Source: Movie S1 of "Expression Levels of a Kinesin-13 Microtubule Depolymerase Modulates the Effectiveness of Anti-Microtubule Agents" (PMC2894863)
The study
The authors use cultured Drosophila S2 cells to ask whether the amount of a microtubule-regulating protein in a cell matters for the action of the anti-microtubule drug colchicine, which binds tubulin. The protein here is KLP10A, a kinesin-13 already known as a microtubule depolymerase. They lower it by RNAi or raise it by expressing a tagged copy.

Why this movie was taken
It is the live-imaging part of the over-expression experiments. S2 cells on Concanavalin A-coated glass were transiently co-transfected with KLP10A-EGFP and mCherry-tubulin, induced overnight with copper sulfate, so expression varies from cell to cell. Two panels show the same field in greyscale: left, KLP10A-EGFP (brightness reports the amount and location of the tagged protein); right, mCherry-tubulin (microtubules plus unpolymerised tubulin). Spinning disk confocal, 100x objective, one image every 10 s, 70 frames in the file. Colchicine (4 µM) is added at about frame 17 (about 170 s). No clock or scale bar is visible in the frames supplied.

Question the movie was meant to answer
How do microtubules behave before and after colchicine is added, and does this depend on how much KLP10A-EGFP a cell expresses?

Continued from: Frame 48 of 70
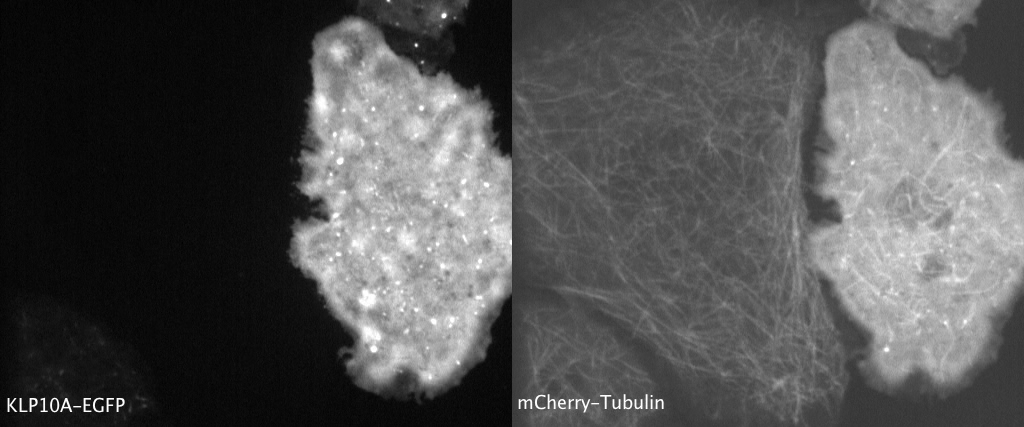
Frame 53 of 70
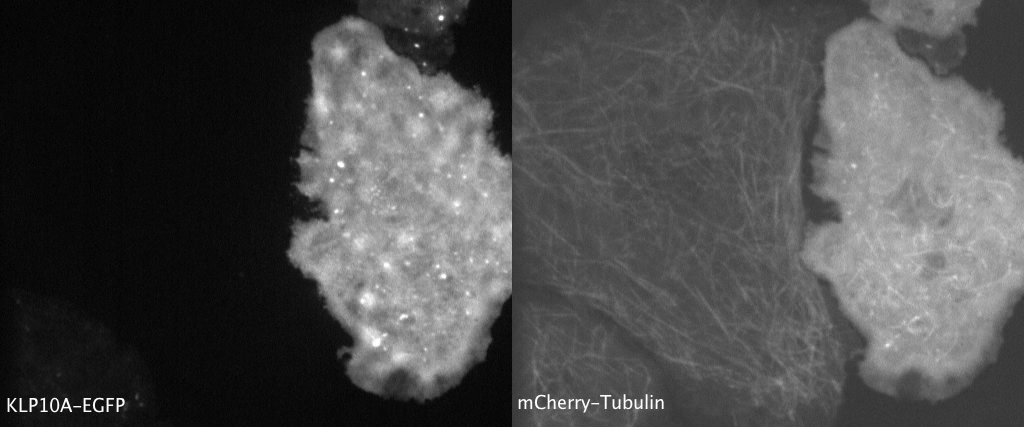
The KLP10A-rich cell keeps a subset of its microtubules, and there is still no sudden collapse about 460 s after the on-screen drug label. Its KLP10A-EGFP puncta turn over between images but stay mostly compact, then many fade in the last 10 to 20 s. The diffuse pool dims too and the trace expresser's streaks vanish, so defocus probably explains much of that fading. The large margin punctum persists with its tubulin, and a second tubulin-positive site near the pole opposite the narrower one also endures, supporting the idea of stalled remnants. Curved filaments survive in the centre and away from the neighbour, while the narrower pole is again mostly haze.

The KLP10A-undetectable neighbour's interior mesh looks more open and its edge bundle weaker, but its filament contrast is no lower than in an equally soft image at frame 39, so this is focus rather than drug-induced loss.

At the pole opposite the narrower one, the outer edge of the notch closes with a thin rim, but the area behind it stays thin, so lamella has only begun to bridge the gap. Such edge activity is probably actin-driven.

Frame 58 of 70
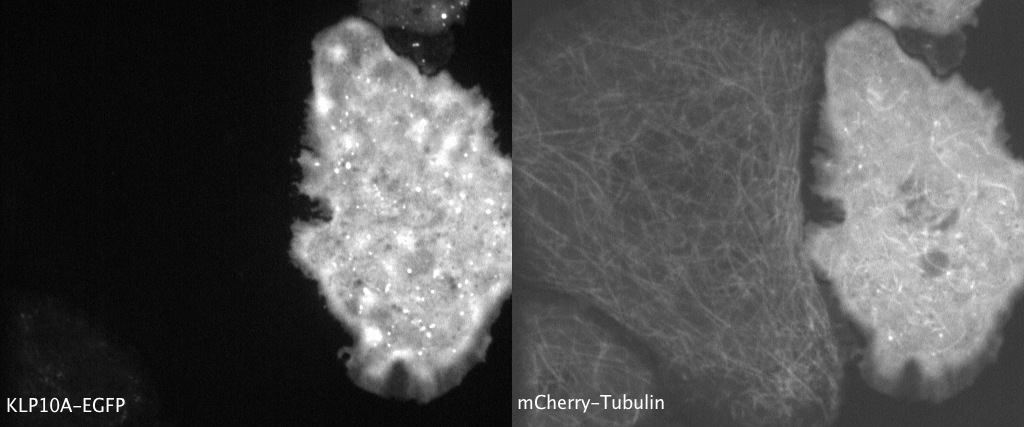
The KLP10A-rich cell keeps its motor on compact sites, only some of them long-lived, about 510 s after the on-screen drug label. Many KLP10A-EGFP puncta stay round, and several near the margin facing the neighbour, along with a cluster of small ones just inside it, can be followed over most of this 50 s with little movement. Most others move, vanish or appear, so binding still turns over. At several spots toward the pole opposite the narrower one, KLP10A coincides with small tubulin dots, which strengthens the case for motor held on short remnants or stalled ends, although aggregates remain possible. The late rise in puncta and diffuse signal is probably better focus, since the neighbour sharpens too.

This cell's looping central filaments survive but are fewer than before drug, while the narrower pole is mostly haze, so loss is partial and advancing slowly. The KLP10A-undetectable neighbour again shows a dense network and strong edge bundles, and the trace expresser keeps its filaments.

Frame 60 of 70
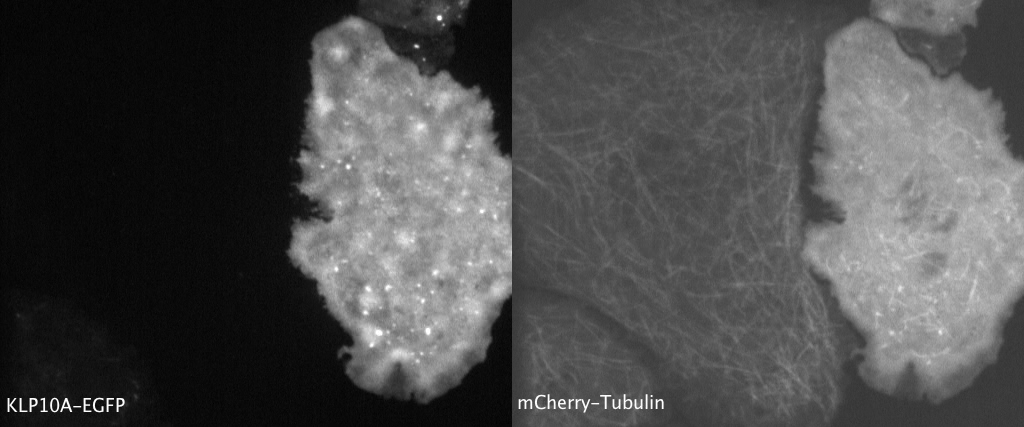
The KLP10A-rich cell has probably not released its motor in the last 10 s, about 530 s after the on-screen drug label. Its KLP10A-EGFP puncta hold steady at first, then many fade together with the diffuse pool as the neighbour's filaments and edge bundle blur, so this is most likely another focus dip.

Several sites stay visible through it: the large margin punctum barely moves, the small cluster inside that margin remains faintly visible, and compact spots persist toward the pole opposite the narrower one, where tubulin dots and short segments also remain. At the margin punctum, tubulin is weaker while KLP10A stays as bright as before, so any remnant there may be shrinking under its motor, or the site is becoming an aggregate.

A looping filament toward the narrower pole changes shape before fading, so surviving microtubules can probably still bend or be pushed by motors even if their ends grow little. Filaments also remain in the centre, and the neighbour keeps its long ones, so loss in the KLP10A-rich cell has not clearly advanced.

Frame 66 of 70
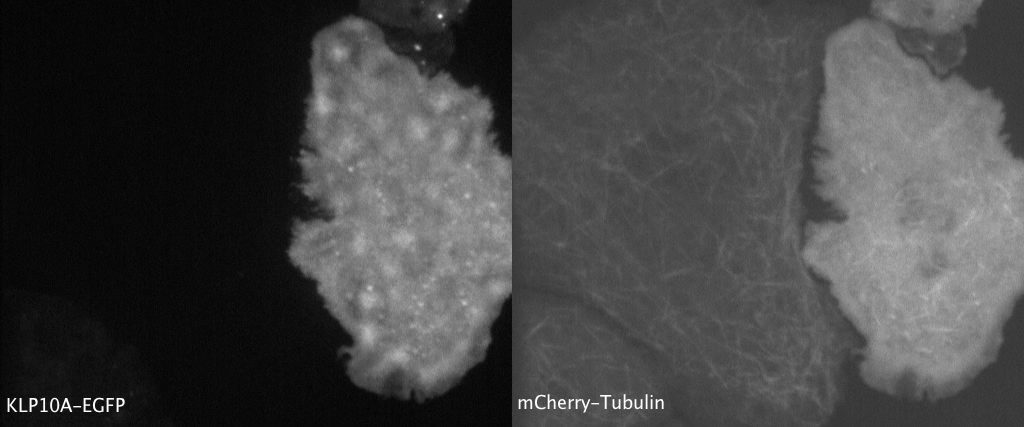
The KLP10A-rich cell still keeps a partial microtubule array and motor at compact sites, with no sustained release or collapse by about 590 s after the on-screen drug label. Its KLP10A-EGFP puncta weaken at frame 62, return by frame 64, then fade again over 20 s. The diffuse pool dims and the neighbour's network blurs with these dips, so focus is the likelier cause.

The sharp view at frame 64 is the most informative. Looping central filaments survive beside the tubulin-poor, probable organelles, and the motor sits mainly in round puncta rather than the rods seen before drug. A margin punctum and the small cluster just inside it stay visible in nearly the same places even through the dips, which fits stalled ends or remnants, or aggregates; the margin punctum now carries little tubulin. The neighbour without detectable KLP10A-EGFP still has a dense network at that moment, so its later sparse, short pieces are not convincing drug-induced loss.

The notch at the opposite pole begins to fill, consistent with continuing lamellar activity.

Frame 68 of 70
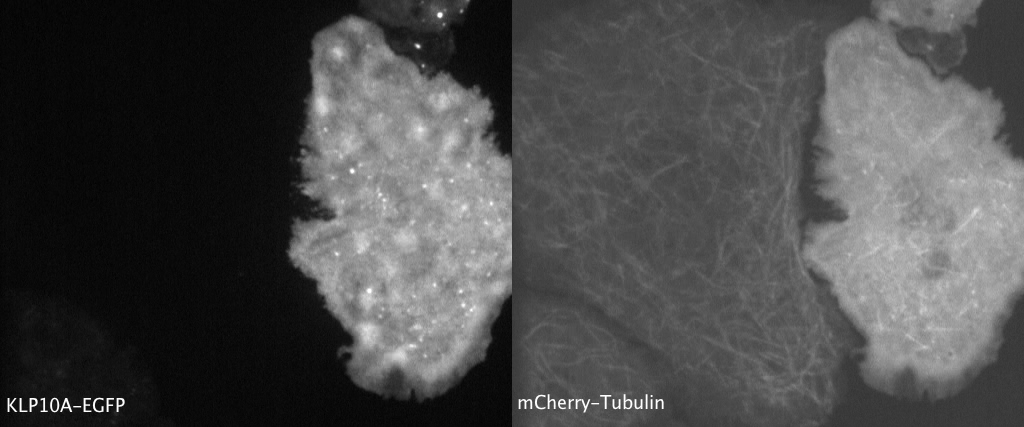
The KLP10A-rich cell still holds the motor at many compact sites about 610 s after the on-screen drug label, alongside a reduced set of microtubules. Its KLP10A-EGFP puncta dim further, then return within one 10 s image as the diffuse pool brightens and the neighbour's network sharpens, so this is refocusing rather than rebinding.

The margin punctum and the small cluster just inside it reappear in nearly the same places, again fitting stalled ends, remnants or aggregates. Nearly all sites are round even in this sharper view, and a bright, straight microtubule segment beside the probable organelles carries no matching KLP10A line, unlike the coated rod seen early on. That hints at loss of motor from surviving lattice, but it is one segment, lattice lines were always faint, and many puncta still sit on tubulin.

The KLP10A-undetectable neighbour keeps long filaments and strong edge bundles, so its sparse look at frame 66 was mostly focal. The KLP10A-rich cell's narrower pole remains mostly haze, making the expression-dependent difference credible but partial.

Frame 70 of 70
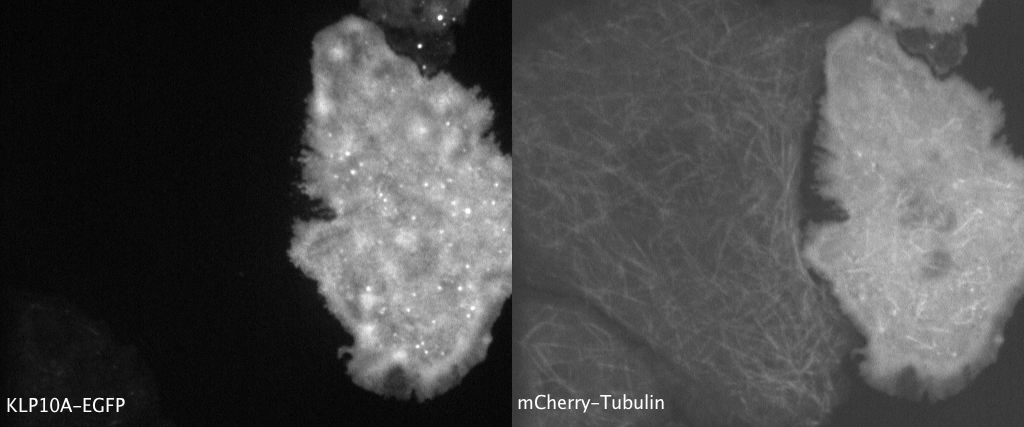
The KLP10A-rich cell ends the movie with a partial microtubule array and its motor on compact sites, about 630 s after the on-screen drug label. Its margin punctum and inner cluster stay almost in place, a central punctum already present at frame 68 brightens as focus improves, and a second spot beside the margin punctum brightens. Some sites therefore persist while many others still change, through new binding, movement or a slight focal shift.

Looping central filaments are clear at frame 69 and survive to the end, so the excess depolymerase and drug have not cleared the polymer. The straight segment beside the probable organelles looks shorter, perhaps from end loss, though tilting out of focus is as likely. The neighbour without detectable KLP10A-EGFP keeps a widespread network, perhaps slightly thinner than earlier; its edge bundle softens only in the last image.

The most consistent change since baseline is from KLP10A rods to puncta, probably reflecting slowed growth. Polymer loss goes with detectable extra KLP10A in two cells: the strong expresser, under heavy haze, and the adjoining weaker expresser, whose thin extension has stayed without filaments.

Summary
S2 microtubules exchange tubulin with a soluble pool. KLP10A is known to depolymerise their ends, while colchicine binds tubulin and poisons growth. Before any visible response, the KLP10A-rich cell kept a dense array, with motor on rods, puncta and faint lattice lines, so high KLP10A alone did not abolish polymer. The on-screen label marks drug at frames 7 to 9 (60–80 s), but the background says near frame 17 (about 160 s). I time from the label; the background's time would shorten every exposure by 100 s.

Little changed until about 190 s. From about 200 s the array thinned gradually across the whole cell, and by 330 s the rods had given way to compact puncta. Relative to the neighbour, filament contrast fell by about 12% by 270 s and a fifth to a quarter by 500–690 s, with mainly curved, central microtubules surviving. The adjoining weaker expresser lost the microtubules of a thin extension between about 230 and 380 s, leaving round KLP10A spots. The neighbour without detectable KLP10A-EGFP kept an extensive network, and the trace expresser kept filaments. Repeated dips in all cells at once were mostly focus drift.

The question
The movie answers this partly, leaning toward yes. At baseline (frames 1 and 17), high and undetectable expressers both have dense, remodelling arrays. After drug, the KLP10A-rich cell loses part of its visible polymer (compare frames 19, 33, 49 and 69), while its neighbour keeps long filaments, thinning by at most about a tenth near the end. The weaker expresser gives the clearest view, against little haze: KLP10A-lined filaments at frame 24, almost none at frame 34, isolated spots from frame 43. Still, few cells, tubulin haze, drifting focus, uncertain drug time and the lack of a no-drug control prevent a firm dose relationship or rate.

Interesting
1. KLP10A-EGFP shifts from rods to round puncta, also in the weaker expresser. Clearly elongated sites drop from about a fifth or more to about one in twenty. Growth may stall with the motor still on ends: in interphase cells KLP10A is reported to stay on plus ends after EB1 leaves (PMC4154291). Only some puncta are long-lived, and a persistent site near the margin keeps its KLP10A while its tubulin fades, so aggregation is possible. The shift is fairly certain, its cause is not. Test: image with EB1, measure puncta turnover by FRAP, and wash in vehicle.

2. Surviving microtubules in the KLP10A-rich cell are mostly curved and central, and the array rearranges less between images than early on, whereas the neighbour's turnover is unchanged. Stable microtubules may resist drug plus motor, or motors may buckle those that remain. Moderately sure, because fewer filaments also leave fixed texture more prominent. Test: track growing ends, stain for acetylated tubulin, and deplete kinesin-1.

3. The margin of the KLP10A-rich cell facing its neighbour forms a notch mostly between frames 1 and 19, before polymer loss is visible, then holds its depth while its walls become fringed. That timing argues against microtubule loss as its cause. The edge at the pole opposite the narrower one thins later, from about frame 30 to 49, and partly refills after frame 60. Microtubule loss might raise contractility there through RhoGEF2 and Rho, as proposed elsewhere. Low confidence. Test: label actin and myosin, and inhibit Rho kinase.

